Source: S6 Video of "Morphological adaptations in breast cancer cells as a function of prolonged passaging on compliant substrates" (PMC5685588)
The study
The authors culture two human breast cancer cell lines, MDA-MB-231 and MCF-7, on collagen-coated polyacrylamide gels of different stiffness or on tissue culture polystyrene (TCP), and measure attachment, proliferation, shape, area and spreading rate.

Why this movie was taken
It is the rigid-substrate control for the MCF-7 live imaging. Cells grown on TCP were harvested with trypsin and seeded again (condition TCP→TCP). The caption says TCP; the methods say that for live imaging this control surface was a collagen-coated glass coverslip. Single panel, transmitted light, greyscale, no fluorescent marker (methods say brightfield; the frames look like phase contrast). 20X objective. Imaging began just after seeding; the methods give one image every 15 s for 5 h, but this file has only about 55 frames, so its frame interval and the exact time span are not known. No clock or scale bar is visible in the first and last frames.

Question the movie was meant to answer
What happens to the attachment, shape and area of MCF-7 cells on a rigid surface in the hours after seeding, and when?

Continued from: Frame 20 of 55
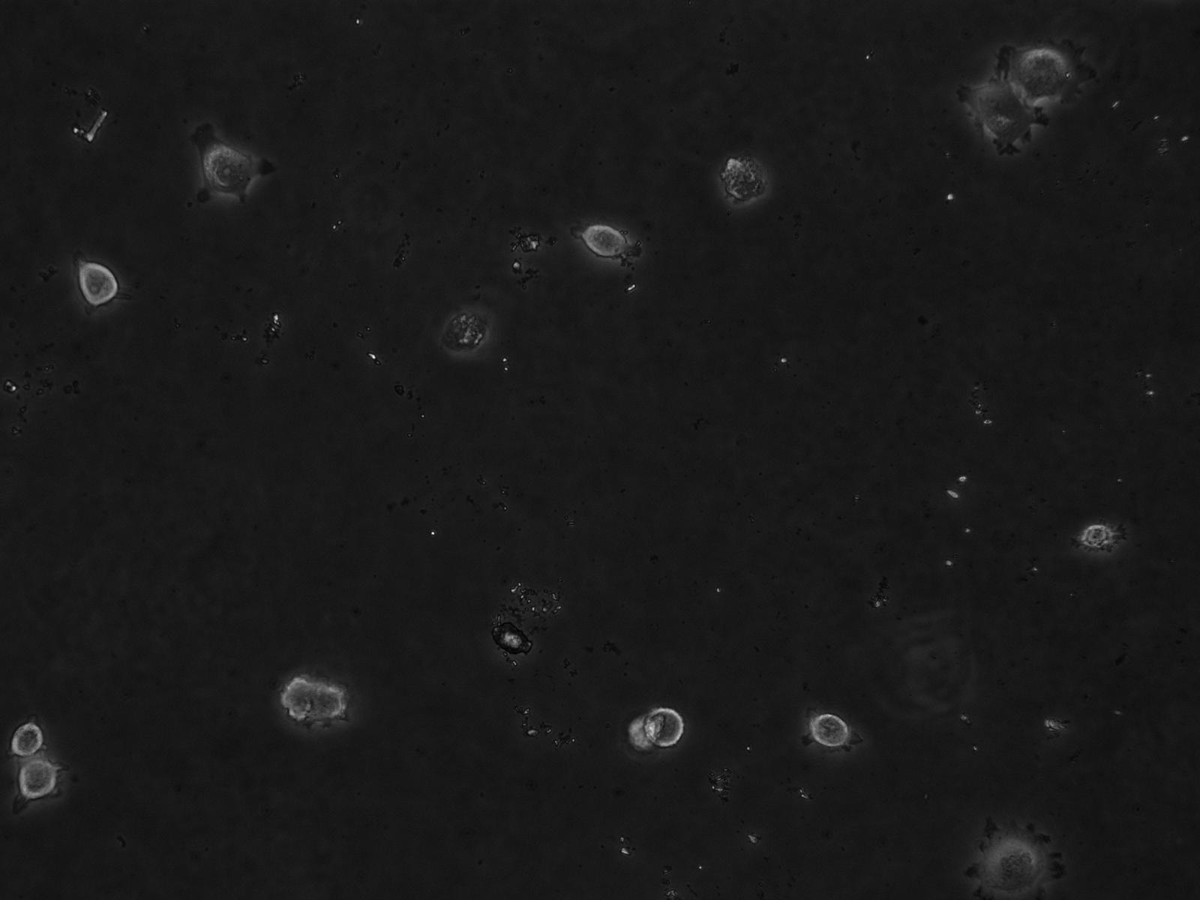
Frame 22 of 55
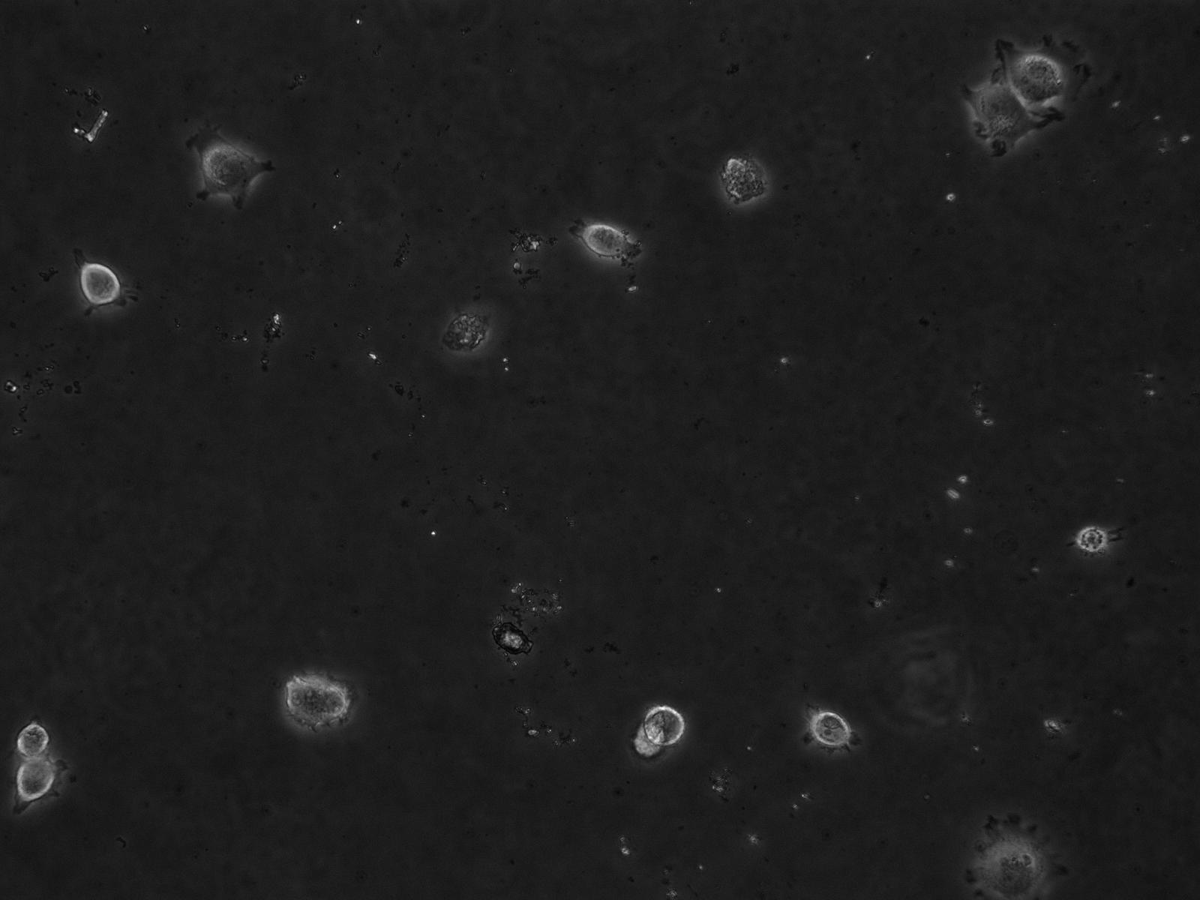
More cells are gaining footholds, and some are now pulling against them. The lower-left cell absorbs its big lobes into a broad, granular, smoother-edged oblong, and short spikes now show on its upper side as well as along the lower edge, where they already stood. Loss of the lobes while the spikes remain suggests that fine, contact-held protrusions are taking over from blebbing, but its earlier fringe collapsed, so lasting adhesion is unproven.

The upper-middle cell now holds dark tufts at both ends of a lengthening body. In the left-edge doublet, the lower cell stretches into a teardrop toward its outer foothold while its partner rounds up, still joined; probably one anchored cell is carrying a loosely held one. The star-shaped cell keeps its corners as its body dims and broadens, and the upper-right pair's upper cell also loses its bright rim, although softer debris on that side means focus contributes.

The far-right cell instead shrinks to a compact body trailing thin strands, possibly retraction fibres. The middle doublet only pivots.

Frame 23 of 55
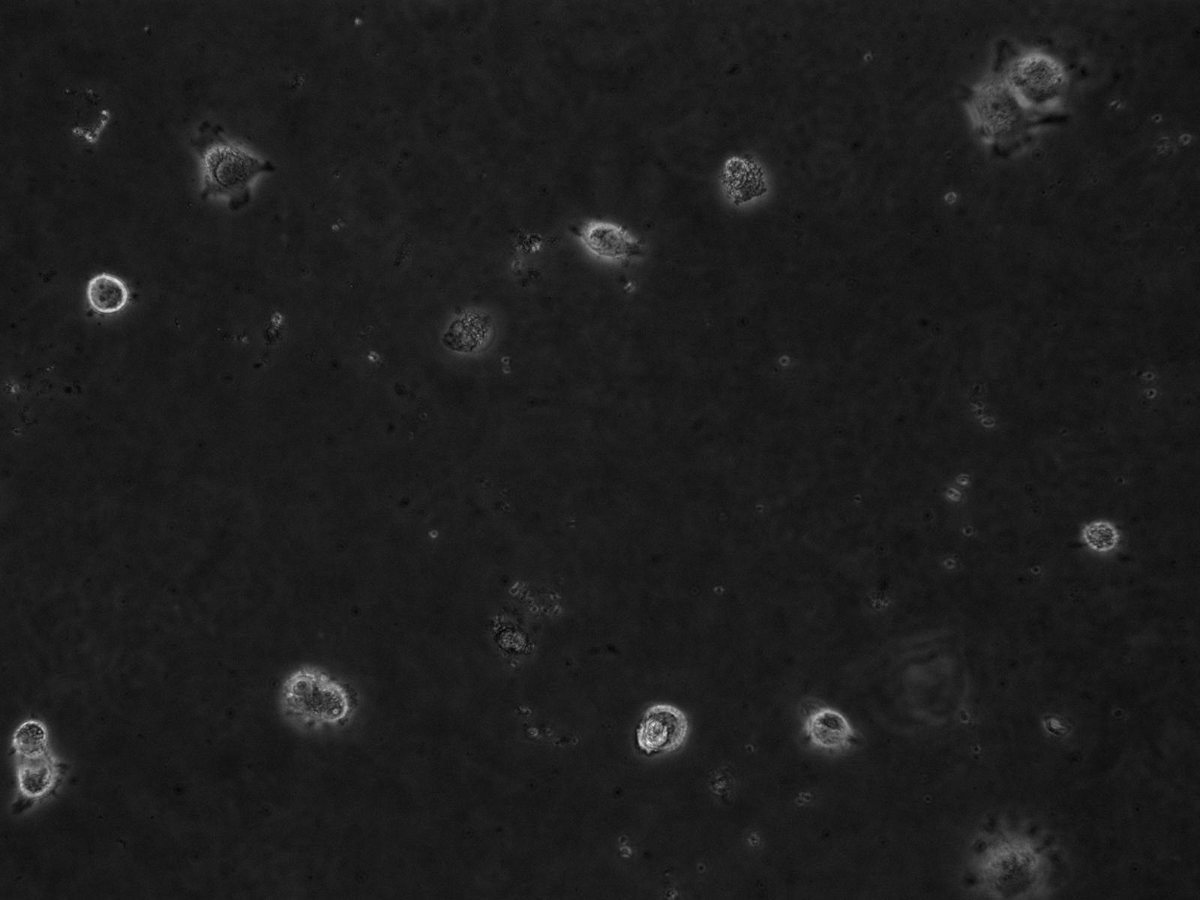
Adhesion is still reversible in weakly anchored cells. The upper-left cell that had been pointed goes from a tufted oval to a near-sphere and shifts by about a quarter of its width, leaving only small dark remnants nearby. Probably some footholds failed and cortical actomyosin tension pulled the body round. The far-right cell also rounds and shifts slightly as its strands largely disappear from view, consistent with release or retraction.

The focus has left the substrate, turning attached debris into rings, so fainter fringes and newly visible granules elsewhere do not show lost adhesion. The star-shaped cell keeps its corners, and the upper-right pair and lowest right-hand cell hold their footprints.

The lower-left cell shows rounded structures, either vacuoles or small blebs, so the fate of its spikes is unclear. The middle doublet now overlaps almost completely, probably one cell above the other; entosis, known in detached MCF-7 cells, cannot be judged from this view.

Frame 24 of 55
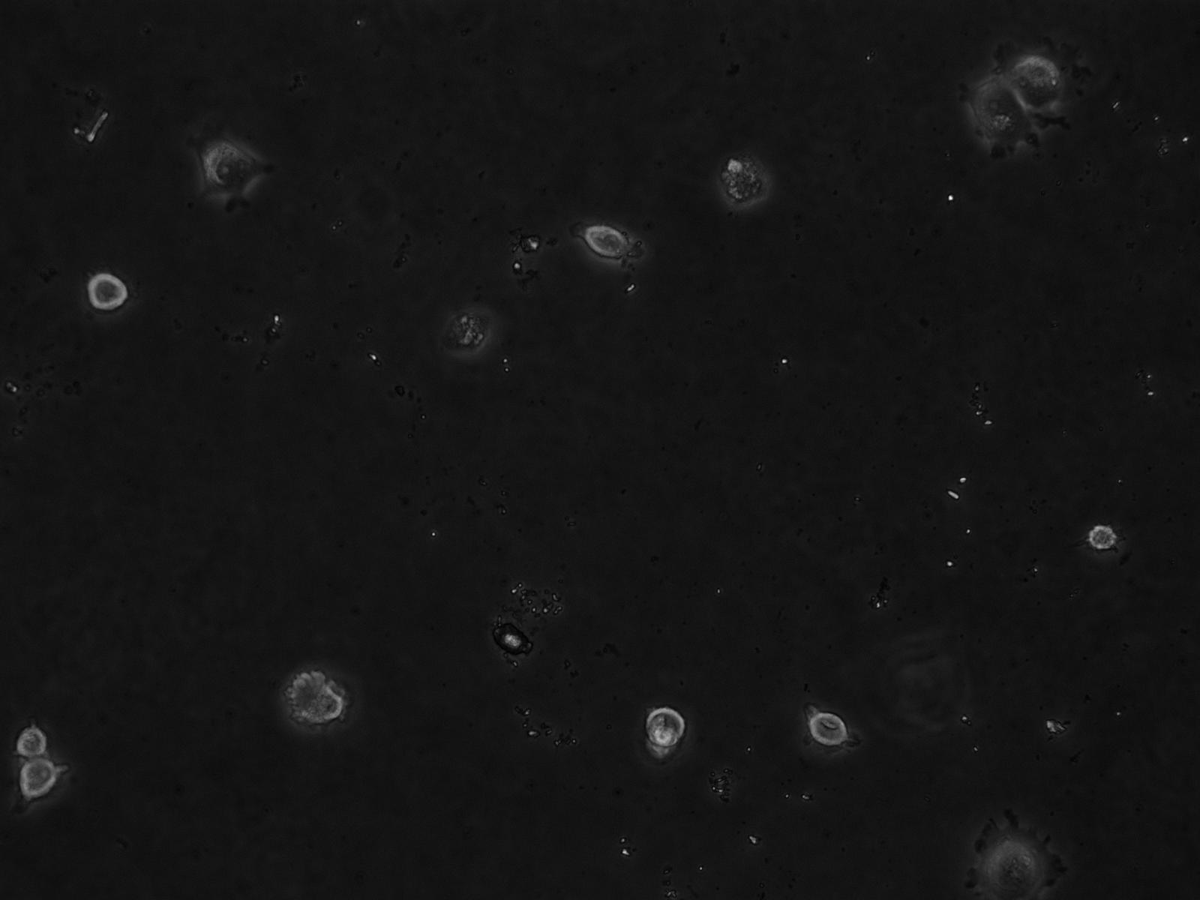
The better-anchored cells have kept their footholds. The focal plane is back near the substrate, with attached debris crisp again, so the sharper edges are mostly a clearer view of the cell base rather than new growth. The lowest right-hand cell and the upper-right pair still carry knobby dark lobes around thin margins, probably adhesion-held actin protrusions. A line between the pair marks their contact, though not whether cadherin junctions have formed. The left-edge doublet's lower cell is angular, with points on several sides, suggesting tension between separate anchors.

The far-right cell again shows fine strands at its base, so I was too quick to suggest they had released. The newly rounded upper-left cell stays put without a clear fringe, so its retreat was real, though it may retain some contact.

The lower-left cell has petal-like lobes along its upper margin, favouring blebs over vacuoles, although ruffles are possible. The middle doublet pivots so that one cell peeks out below the other. The granular cells still show no spreading fringe.

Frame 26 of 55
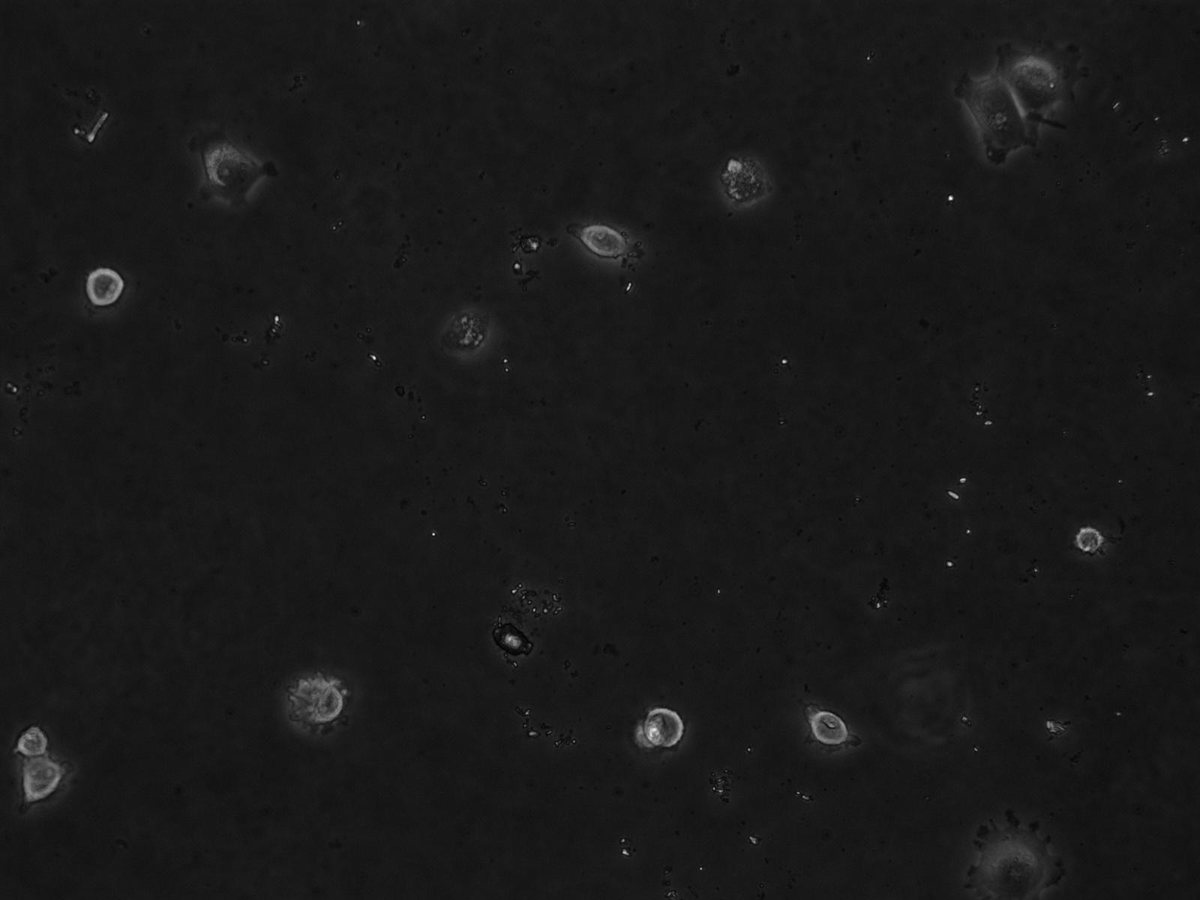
The best-attached cells are starting to pull hard between fewer, stronger footholds. The lower cell of the upper-right pair goes from a rounded sheet with many small lobes to a polygon, with straight or slightly concave edges running between dark corners. The star-shaped cell likewise darkens its corner lobes. Debris stays crisp, so this is not focus. Probably adhesions have matured at the corners while actomyosin bundles tighten the edge between them, which a rigid surface would allow. The lowest right-hand cell differs, keeping a ring of many separate lobes around its dim body.

The far-right cell moves about half its width, staying compact, and the long strand on one side is no longer seen, so some of its anchors now do seem to have given way. A dark speck near it also changes place and is more likely loose debris than a remnant of the cell. The lower-left cell's petals give way to short spikes, another switch whose persistence is untested. The left-edge doublet's lower cell broadens as its pointed side process turns into a rounded lobe. The middle doublet only pivots, and the rounded upper-left cell barely moves without spreading.

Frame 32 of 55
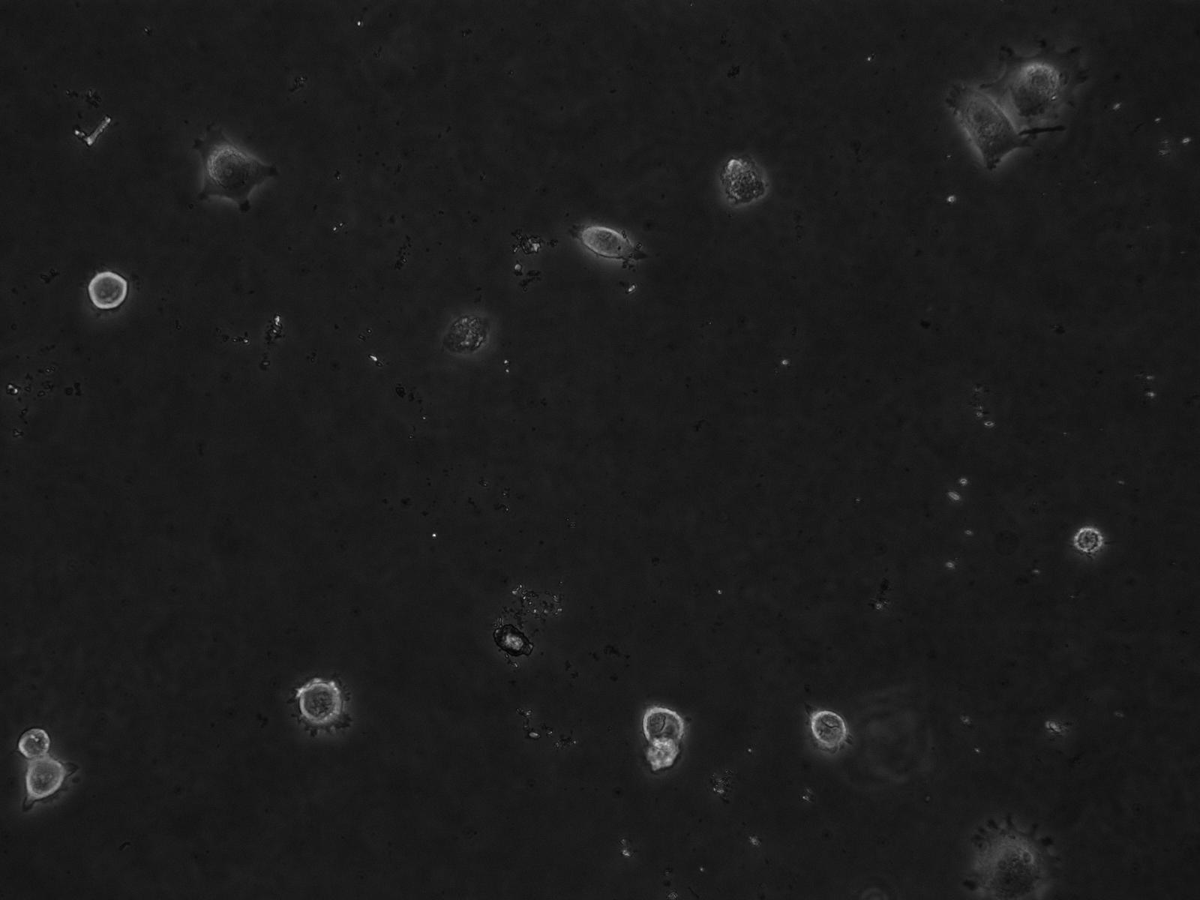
The population is separating further: anchored cells reinforce their corners while weakly held cells tighten back into spheres. The star-shaped cell sharpens into a flat polygon with concave edges between dark corners, as expected if actomyosin is pulling across secure adhesions. In the upper-right pair, the two bodies draw apart, so the bright line between them widens into a gap, and the lower cell elongates between end corners. A straight, dark strand runs from one of its corners, perhaps a taut retraction fibre. Tension in both cells probably stretches their shared contact without breaking it. The spindle-shaped upper-middle cell keeps both end tufts. The left-edge doublet's lower cell draws its side lobe back into a point.

The cell beside the middle doublet gradually goes from a pointed lemon to nearly round, suggesting that its footholds are shortening or failing. The lower-left cell contracts early into a compact, bright-rimmed body, then keeps short dark knobs around it; it holds contacts without spreading. The far-right cell stays small with a beaded rim, probably blebs.

The middle doublet's lumpy partner swings out, back over or under its neighbour, and out again, which argues against completed entosis.

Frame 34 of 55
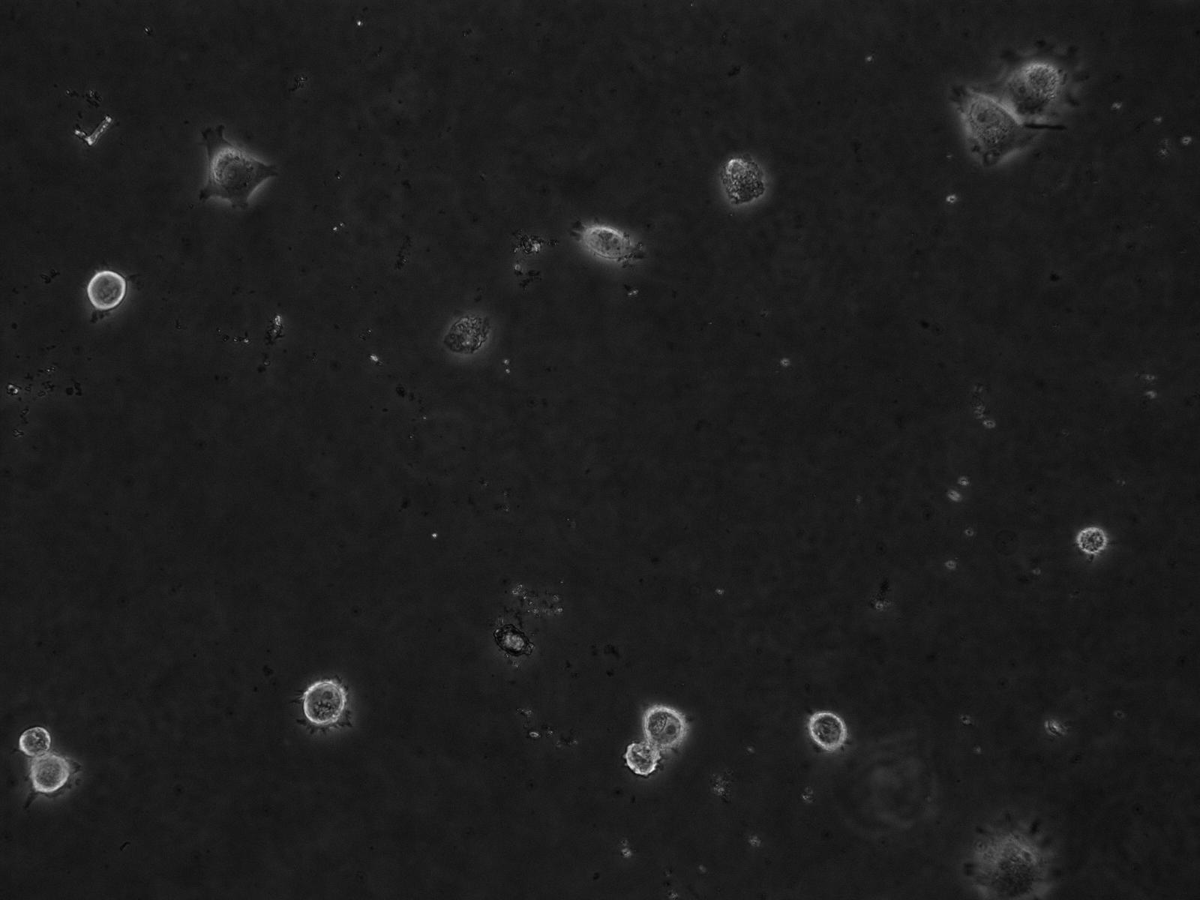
Spreading remains reversible, and cells now diverge according to whether their footholds hold under tension. The star-shaped cell lengthens its upper corner lobes while its edges stay concave, so actin protrusion probably continues at anchored corners as actomyosin pulls between them. In the upper-right pair, the lower cell redraws its outer margin into a broader triangle without giving up its footprint.

The left-edge doublet's lower cell retreats: its teardrop body rounds up, leaving thin points that may be retraction fibres. The cell beside the middle doublet also loses its last corner. The lower-left cell rounds further but keeps short spikes. The round upper-left cell shows small dark tufts again, possibly early re-anchoring, though focus has softened slightly.

The middle doublet's partner swings outward until only a narrow contact remains, turning smooth then knobbly, so it is weakly anchored with an active cortex. The ghostly outline drifts relative to fixed debris, reviving the suspended-cell reading I had discounted.

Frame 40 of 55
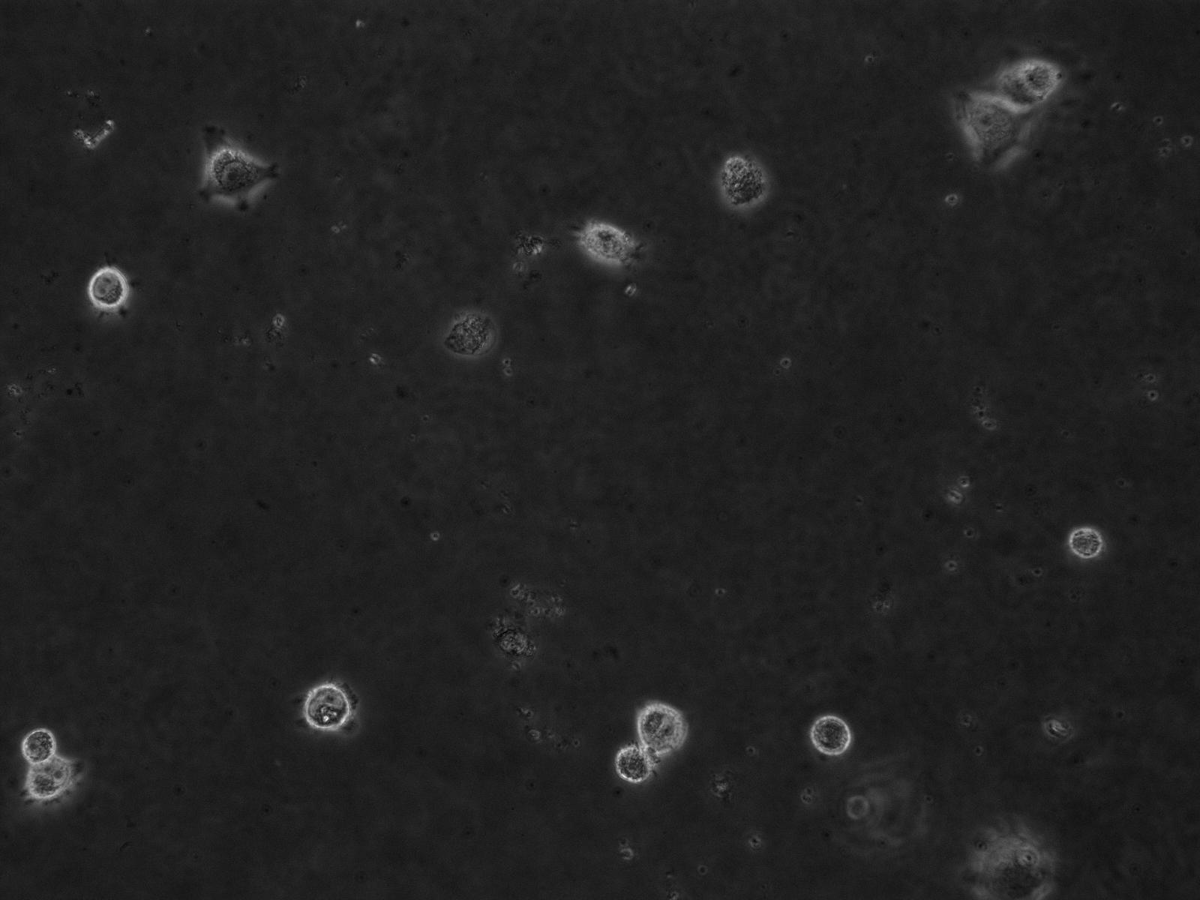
The split between anchored and weakly held cells persists, with little net spreading. The cell beside the middle doublet completes its retreat, going from slightly oval to a smooth circle with a small shift. Having lost its last corner, it probably has too few footholds to resist cortical tension.

In the upper-right pair, the upper cell lengthens from a round body into an oval lying along its neighbour, with a longer apparent border between them. Cadherin adhesion could be extending this contact, but shape alone cannot show a junction. The star-shaped cell holds its corners. The left-edge doublet's lower cell becomes irregular again with tufts on its free side, so its rounding was not a final detachment.

The middle doublet's small partner swings under and back out, becoming smoother, while the larger cell tapers toward it, suggesting a contact that bears load. Debris blurs into rings as focus leaves the substrate, so weaker fringes on the lowest right-hand cell and granules in the lower-left cell do not establish retraction or damage.

